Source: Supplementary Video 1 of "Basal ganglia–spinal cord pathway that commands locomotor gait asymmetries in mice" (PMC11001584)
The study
The authors record and manipulate neurons of the basal ganglia and brainstem in freely moving adult mice to learn how these areas engage spinal locomotor networks. Chx10 Gi neurons are excitatory neurons of the medullary gigantocellular nucleus (Gi) that project to the spinal cord.

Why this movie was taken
It shows endoscopic recording of single Chx10 Gi neurons on the left side during free movement. Cre-dependent GCaMP6s (brighter when calcium rises) was expressed using the Chx10-Cre allele and imaged at 20 Hz through a GRIN lens with a head-mounted miniature microscope. Top left: overhead view of the cabled mouse in an open field (50 x 50 cm in the methods), with tracked body points as coloured dots. Top right: raw fluorescence. Below it: dF/F, with two outlined regions (red, yellow). Bottom: scrolling plots of angular velocity (positive = left, negative = right) and of dF/F in matching colours; the line at 0 s is the current moment, with upcoming data in grey. No image scale bar; playback speed not stated.

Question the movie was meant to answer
Does the activity of individual left Chx10 Gi neurons relate to the mouse's movement, and if so, how?

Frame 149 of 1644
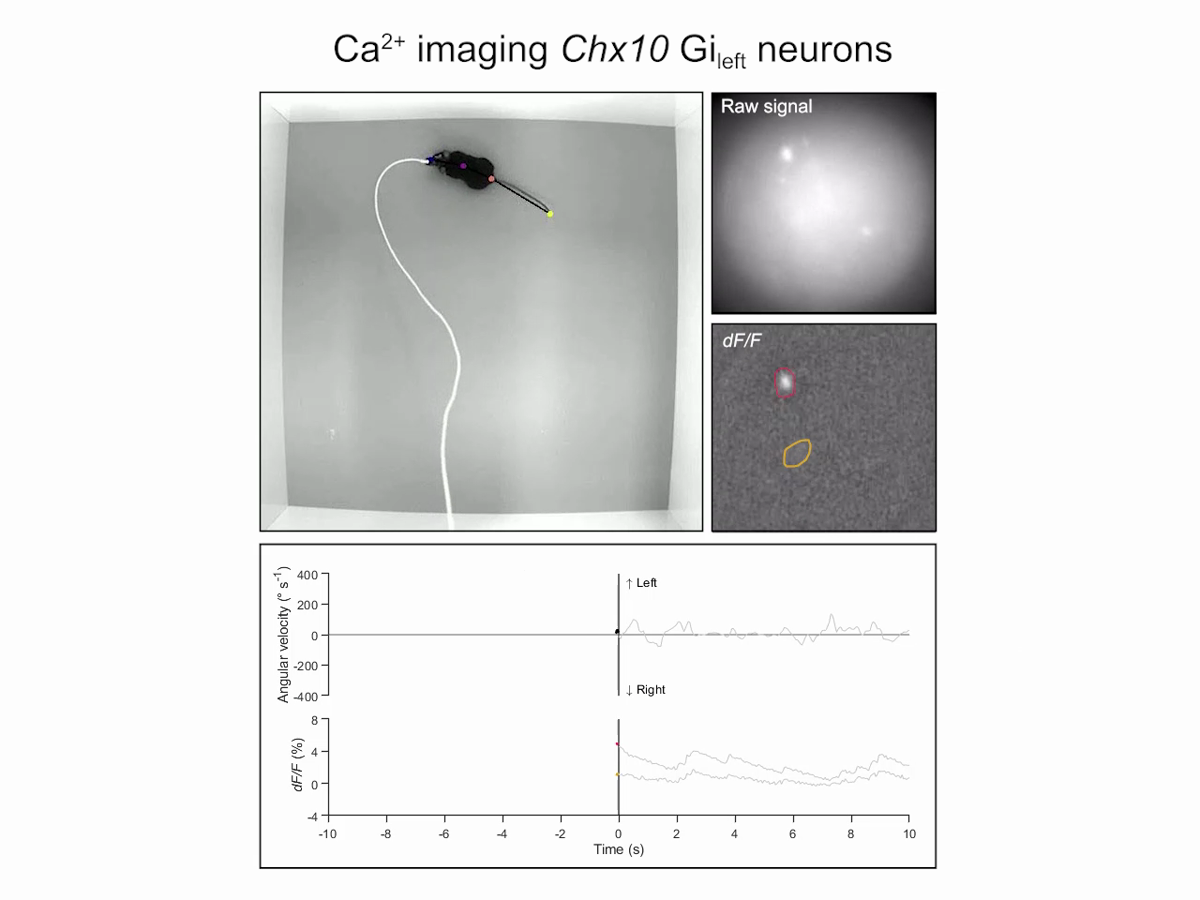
Chx10 Gi neurons are excitatory reticulospinal cells that carry brainstem movement commands to spinal locomotor circuits. In other work, they project mainly to the same side of the cord; activating them on one side turns a mouse toward that side, while bilateral activation halts locomotion. The left-side population should therefore favour left turns, and this recording asks whether individual cells behave that way during spontaneous movement. Spiking admits calcium, which brightens GCaMP6s, but the indicator decays over a second or more, so fluorescence outlasts the firing and blurs its timing.

At this moment the mouse is nearly straight from head to tail base and is barely rotating, with angular velocity slightly leftward of zero. Yet one outlined neuron is already calcium-loaded, at about 5% dF/F and standing out from background, while its neighbour sits near 1%. The upcoming trace shows the brighter cell falling over the next two seconds, so its signal is probably the tail of firing before the plotted record began, though activity unrelated to turning is also possible. The difference between the cells suggests they are not uniformly recruited, but one instant cannot link either to turning. Whether the mouse is walking also cannot be judged from a single frame.

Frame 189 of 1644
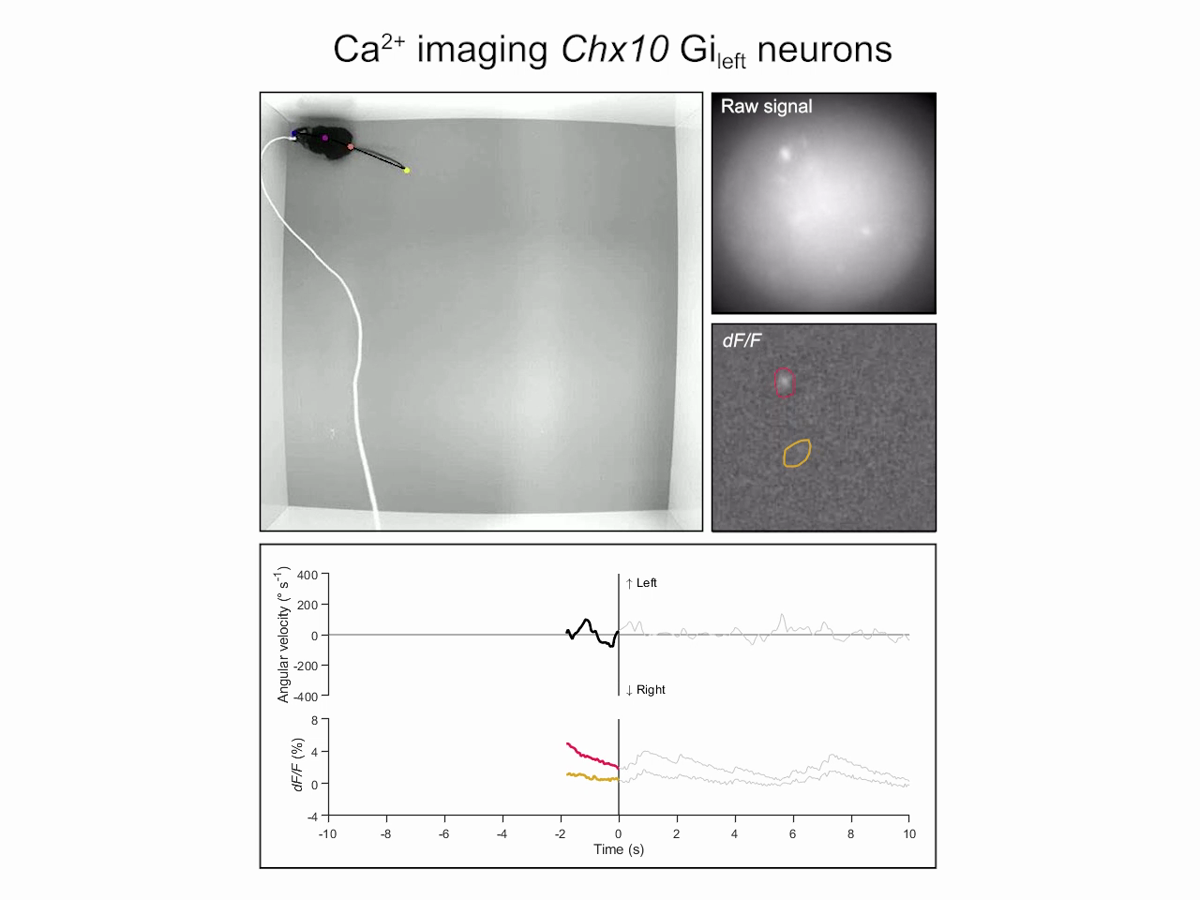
Both left Chx10 Gi neurons lose calcium while the mouse walks, so forward locomotion alone does not appear to drive them strongly here. Judged against the arena width, the animal covers roughly 16 cm in 1.6 s, following the wall into the corner. The more active cell falls smoothly from about 5% to 2% dF/F and its neighbour from about 1% to 0.5%. This slow fall supports the earlier reading of GCaMP6s decaying after prior firing, although weak continuing activity could be hidden beneath it.

The mouse swings left at up to about 100°/s, turning some 35° from a tilt toward the wall to slightly past parallel, then right at about 75°/s. Neither cell shows a clear calcium rise with the left swing, although the stronger cell's decay flattens slightly during it. Heading corrections made while walking may recruit other Chx10 Gi cells or different pathways, or evoke too few spikes to detect. The corner now limits forward travel, so the mouse must turn or stop next.

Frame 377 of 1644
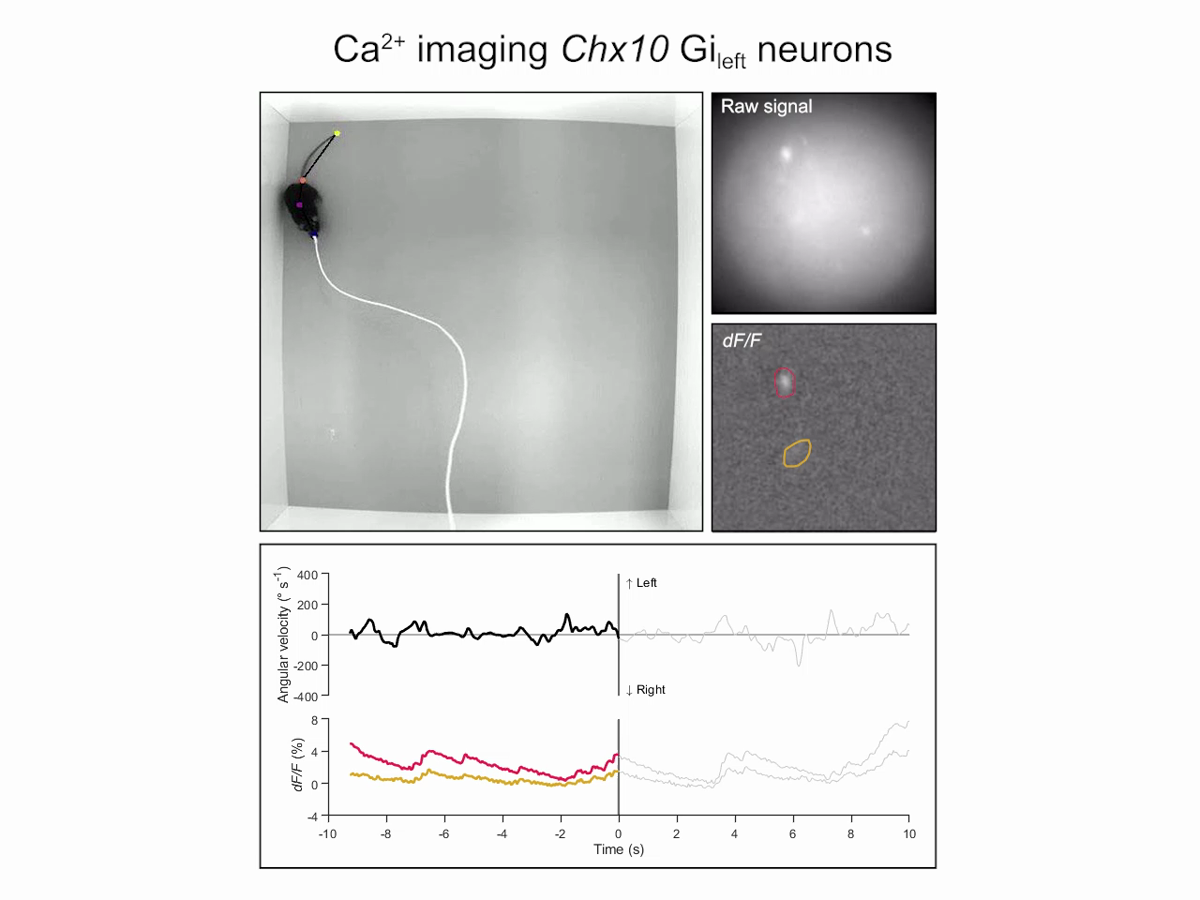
Both left Chx10 Gi neurons now gain calcium during two separate left turns, the first clear evidence here for turn-related recruitment. As the mouse bends its head left in the corner, rotating at up to about 85°/s, the more active cell rises from about 2% to 4% and its neighbour from about 0.2% to 1.5%. The mouse then holds that leftward bend almost motionless for about 3 s while both signals mostly fall, so neither a held bend nor immobility appears to sustain strong firing. The fall is broken by two small steps in both cells, under 1% each, which accompany slight further leftward rotations of about 40°/s; so even small movements can recruit these cells from a standstill.

A brief rightward swing brings no clear rise. The mouse then turns about 85° left along the adjoining wall, at up to about 125°/s, and both signals climb again, the stronger to about 3.5%, in small steps that suggest repeated firing. Because this second rise accompanies walking out of the corner, halting cannot explain both events. Shared turn-related input probably recruits the two cells together, though scattered light could contribute. The earlier unanswered left swing still shows that rotation speed alone does not predict their response.

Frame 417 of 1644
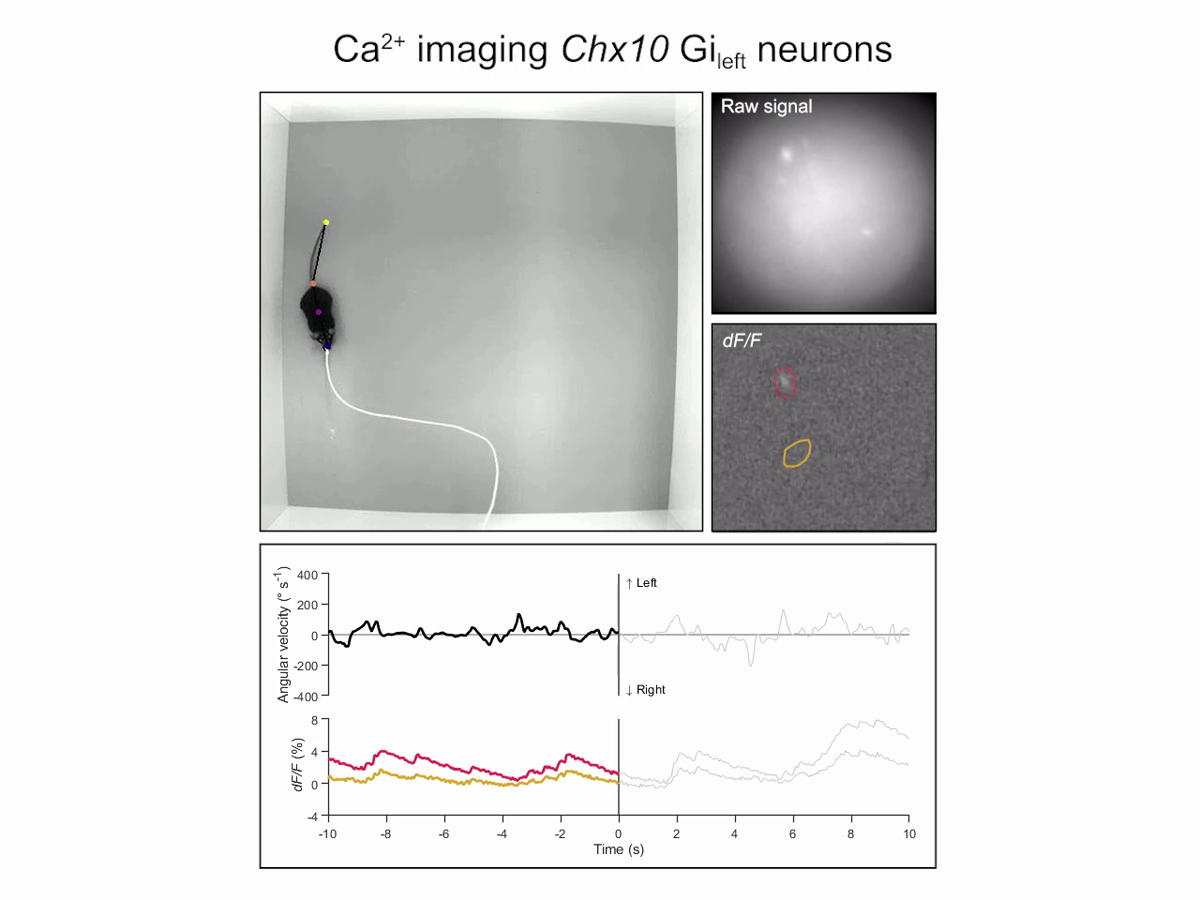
Both left Chx10 Gi neurons fall quiet, or nearly so, once the left turn ends, although the mouse keeps walking. It covers roughly 12 cm along the wall in 1.6 s, with its body straightening from the leftward bend and only small rotations, at most about 40°/s. These alternate between right and left, so heading ends where it began. Meanwhile the stronger cell drops from about 3.5% to 1.3% dF/F and its neighbour from about 1.5% to 0.2%.

The stronger signal halves in just over a second, about what GCaMP6s clearance alone could give, so little new firing seems needed to explain the curve. Earlier, walking coincided with falling calcium, and here it does so again, straight after a rise during a turn. This strengthens the case that leftward turning, rather than stepping itself, recruits these cells. The small rightward rotations add no visible calcium, but they are too weak and too quickly reversed to test rightward turning; the small leftward ones add none either.

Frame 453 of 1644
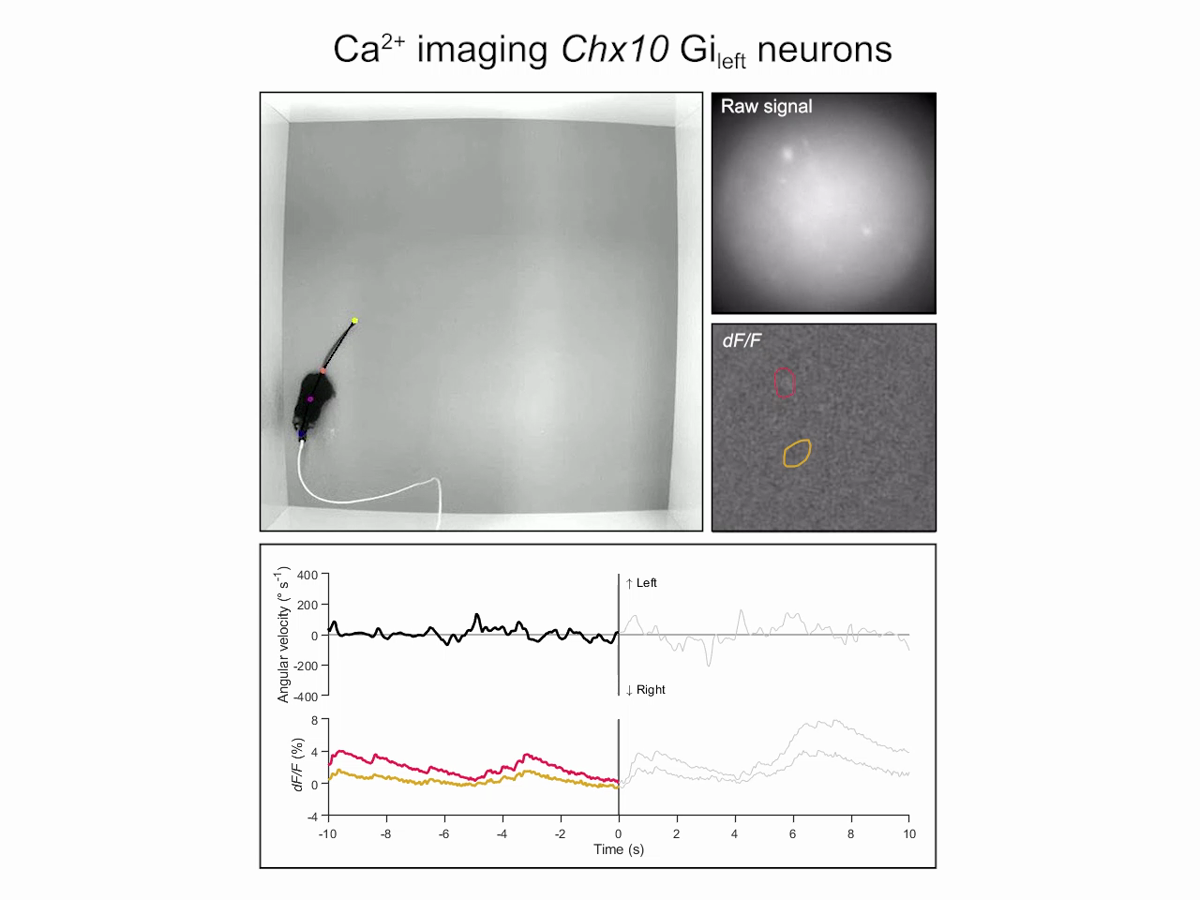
Both left Chx10 Gi neurons sink to their lowest levels so far while the mouse keeps walking and gradually veers right. Over 1.5 s it advances roughly 11 cm, and its body axis swings about 30° toward the wall on its right, in small rotations peaking near 50°/s. The stronger cell falls from about 1.2% to 0.2% dF/F and fades nearly into background, while its neighbour slips from about 0.3% to slightly below zero.

Though each rotation is slow, they add up to a real rightward change of heading, and neither cell gains calcium. This modestly favours a preference for left turns over any change of direction, and again shows that stepping does not require strong firing by these two cells. The smooth fall probably reflects calcium clearance with few new spikes. Active inhibition during rightward veering is possible, but a slightly negative dF/F could also be baseline error. With so little residual calcium, the left swing of about 130°/s due within half a second should be read out cleanly.

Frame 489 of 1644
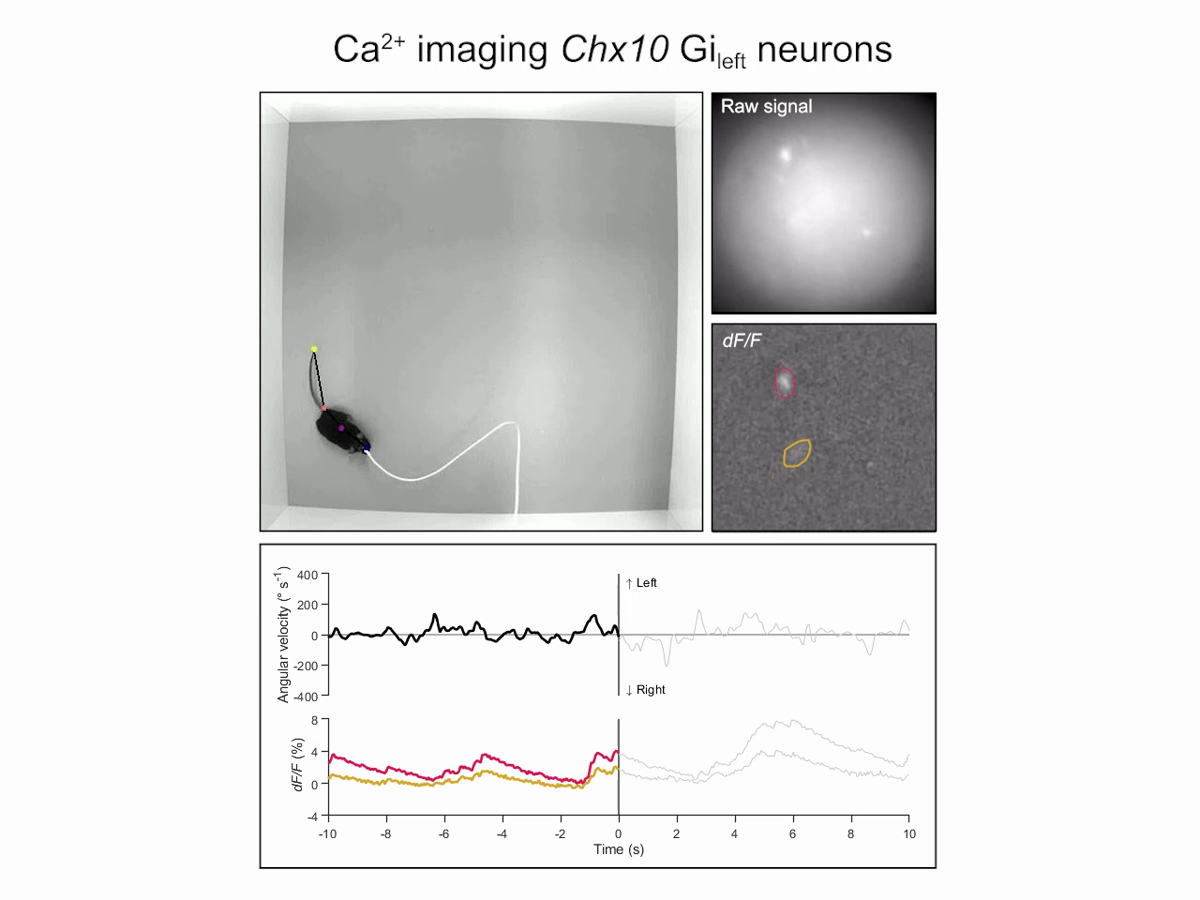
Both left Chx10 Gi neurons fire strongly as the mouse turns left, the cleanest turn-linked response so far because it starts from near-empty calcium. The stronger cell jumps from about 0.2% to 3.7% dF/F, mostly within half a second, and its neighbour from slightly below zero to about 1.7%. The climb begins as rotation accelerates toward about 130°/s. Because GCaMP6s lags spiking, firing probably began around turn onset, though this timing cannot show that the cells caused the turn.

The mouse has almost stopped advancing as its head bends left. Its trunk then follows and it walks off, having turned about 60° in all. Such a head-led turn fits the known ipsilateral action of Chx10 Gi neurons. The pause could contribute, but calcium fell during the earlier pause. As rotation nears zero both signals dip, then step up again with a smaller left swing, suggesting renewed firing. The matched timing fits shared input, although scattered light remains possible.

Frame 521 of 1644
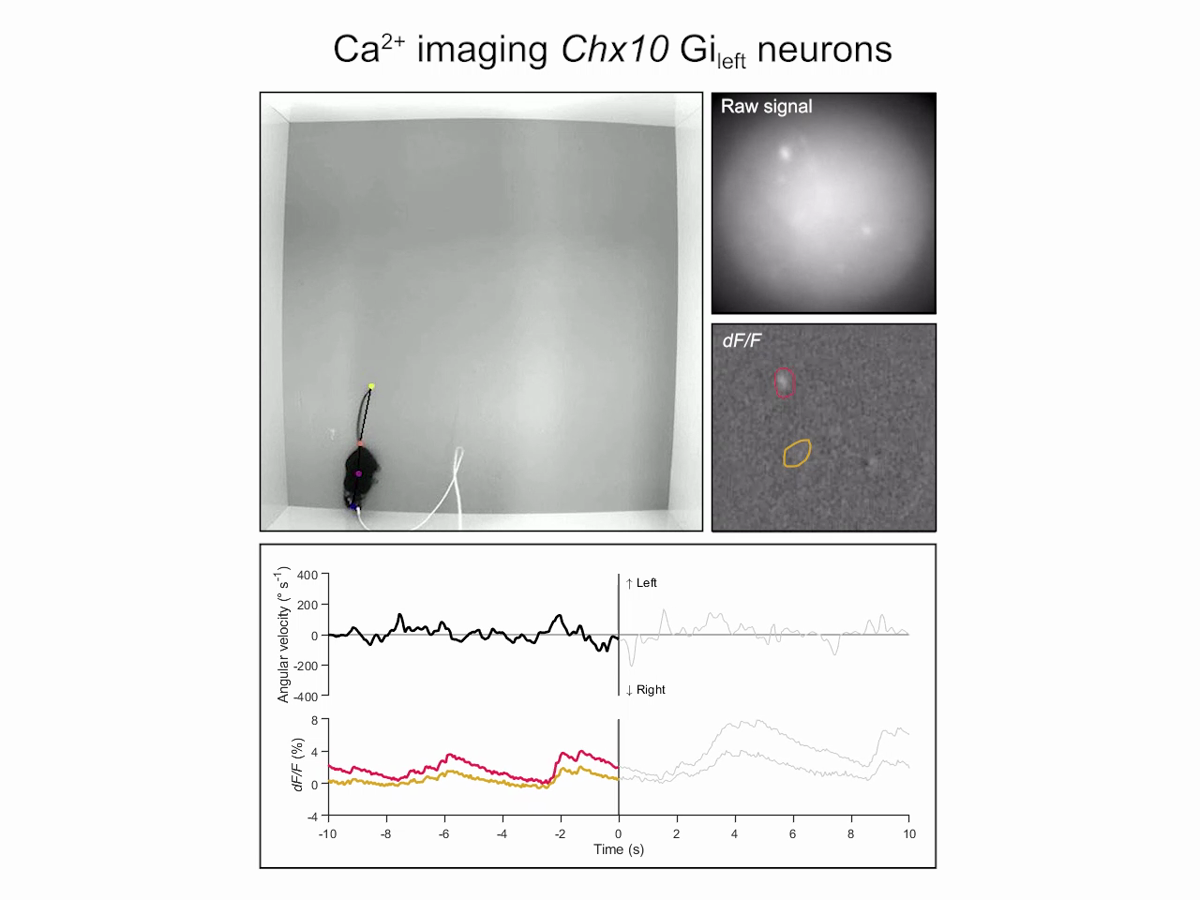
Both left Chx10 Gi neurons lose calcium while the mouse turns right, so this is the best test of direction so far. The body axis swings about 50° rightward in roughly 1.3 s, with two bursts of rotation near 100°/s, nearly matching the preceding left turn in size and speed. Yet the stronger cell falls from about 4% to 2% dF/F and its neighbour from about 2% to 0.6%, with no clear upward step at either burst. Turning in general therefore does not explain their recruitment; turning left fits better.

The mouse advances about 6 cm, then nearly stops with its snout at the wall, and the fall continues, so slowing alone does not drive these cells either. The decay is compatible with GCaMP6s clearance after the left turn, though residual calcium could mask weak firing, and active inhibition cannot be separated from simple loss of drive. Rightward steering probably relies on right-side Chx10 Gi cells, which are not imaged here. The sharper right swing, near 200°/s, is still about half a second away.

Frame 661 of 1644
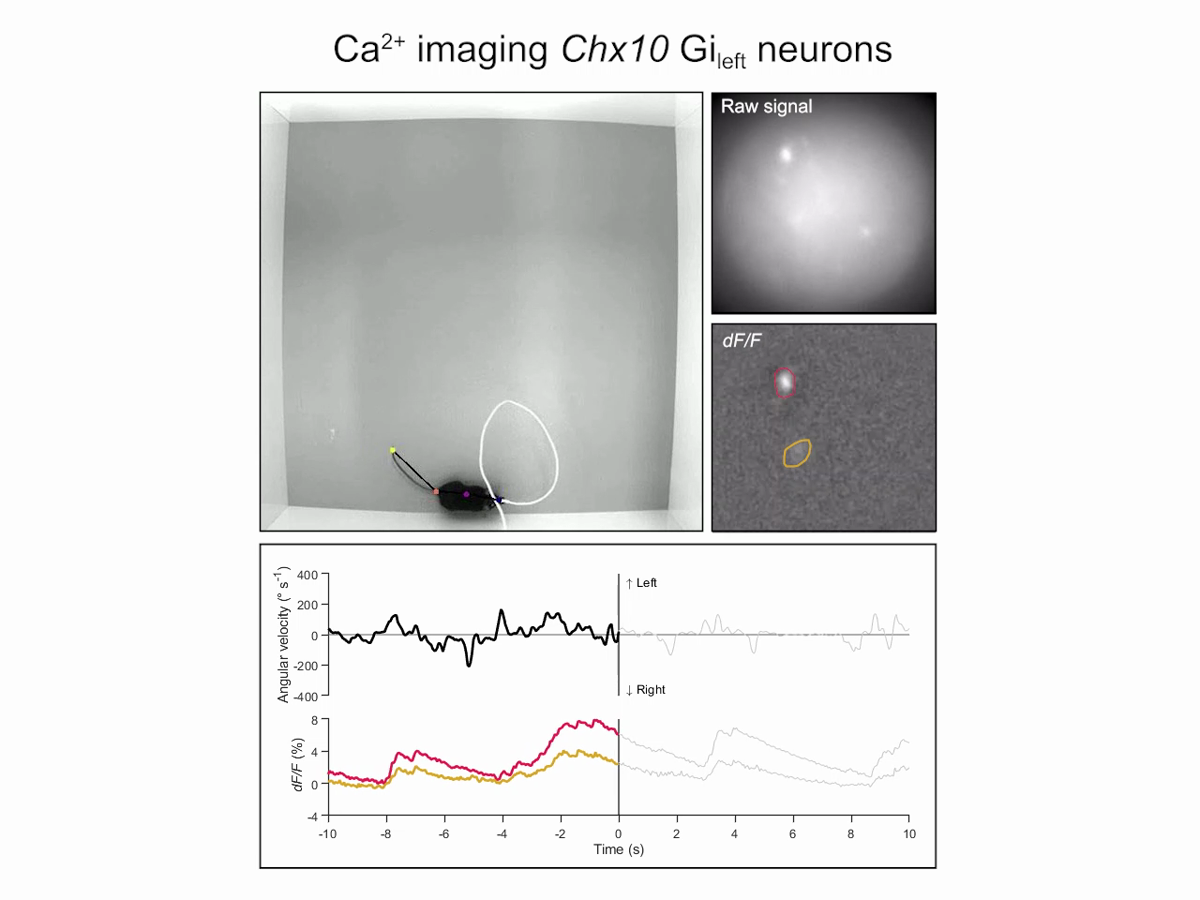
Both left Chx10 Gi neurons ignore the sharpest right turn so far, then reach their highest calcium yet during a large left turn. As the mouse swings right at about 200°/s, part of a further rightward turn of nearly 80°, the stronger cell keeps falling, from about 2% to under 1% dF/F. Speed of turning therefore does not explain the weak response to earlier right turns; direction does.

A brief left swing near 150°/s then turns the mouse about 25° toward the corner and adds nearly 1% to the stronger cell. With the snout in the corner, a slower leftward movement of only about 40°/s adds a little more, lifting it to about 2.6%, so peak speed does not set response size. The mouse then turns about 140° left out of the corner, with its head bent up to some 55° left of its hindquarters and rotation near 140°/s, and the cells climb to about 7.5% and 4%. Because GCaMP6s sums calcium over successive spikes, this probably reflects longer firing, so response size may follow a turn's extent or duration more than its peak speed. That would not explain the first, unanswered left swing, which was about 35° and made while walking.

Once straightened, the mouse walks on along the wall, and both signals start to fall, again separating turning from stepping.

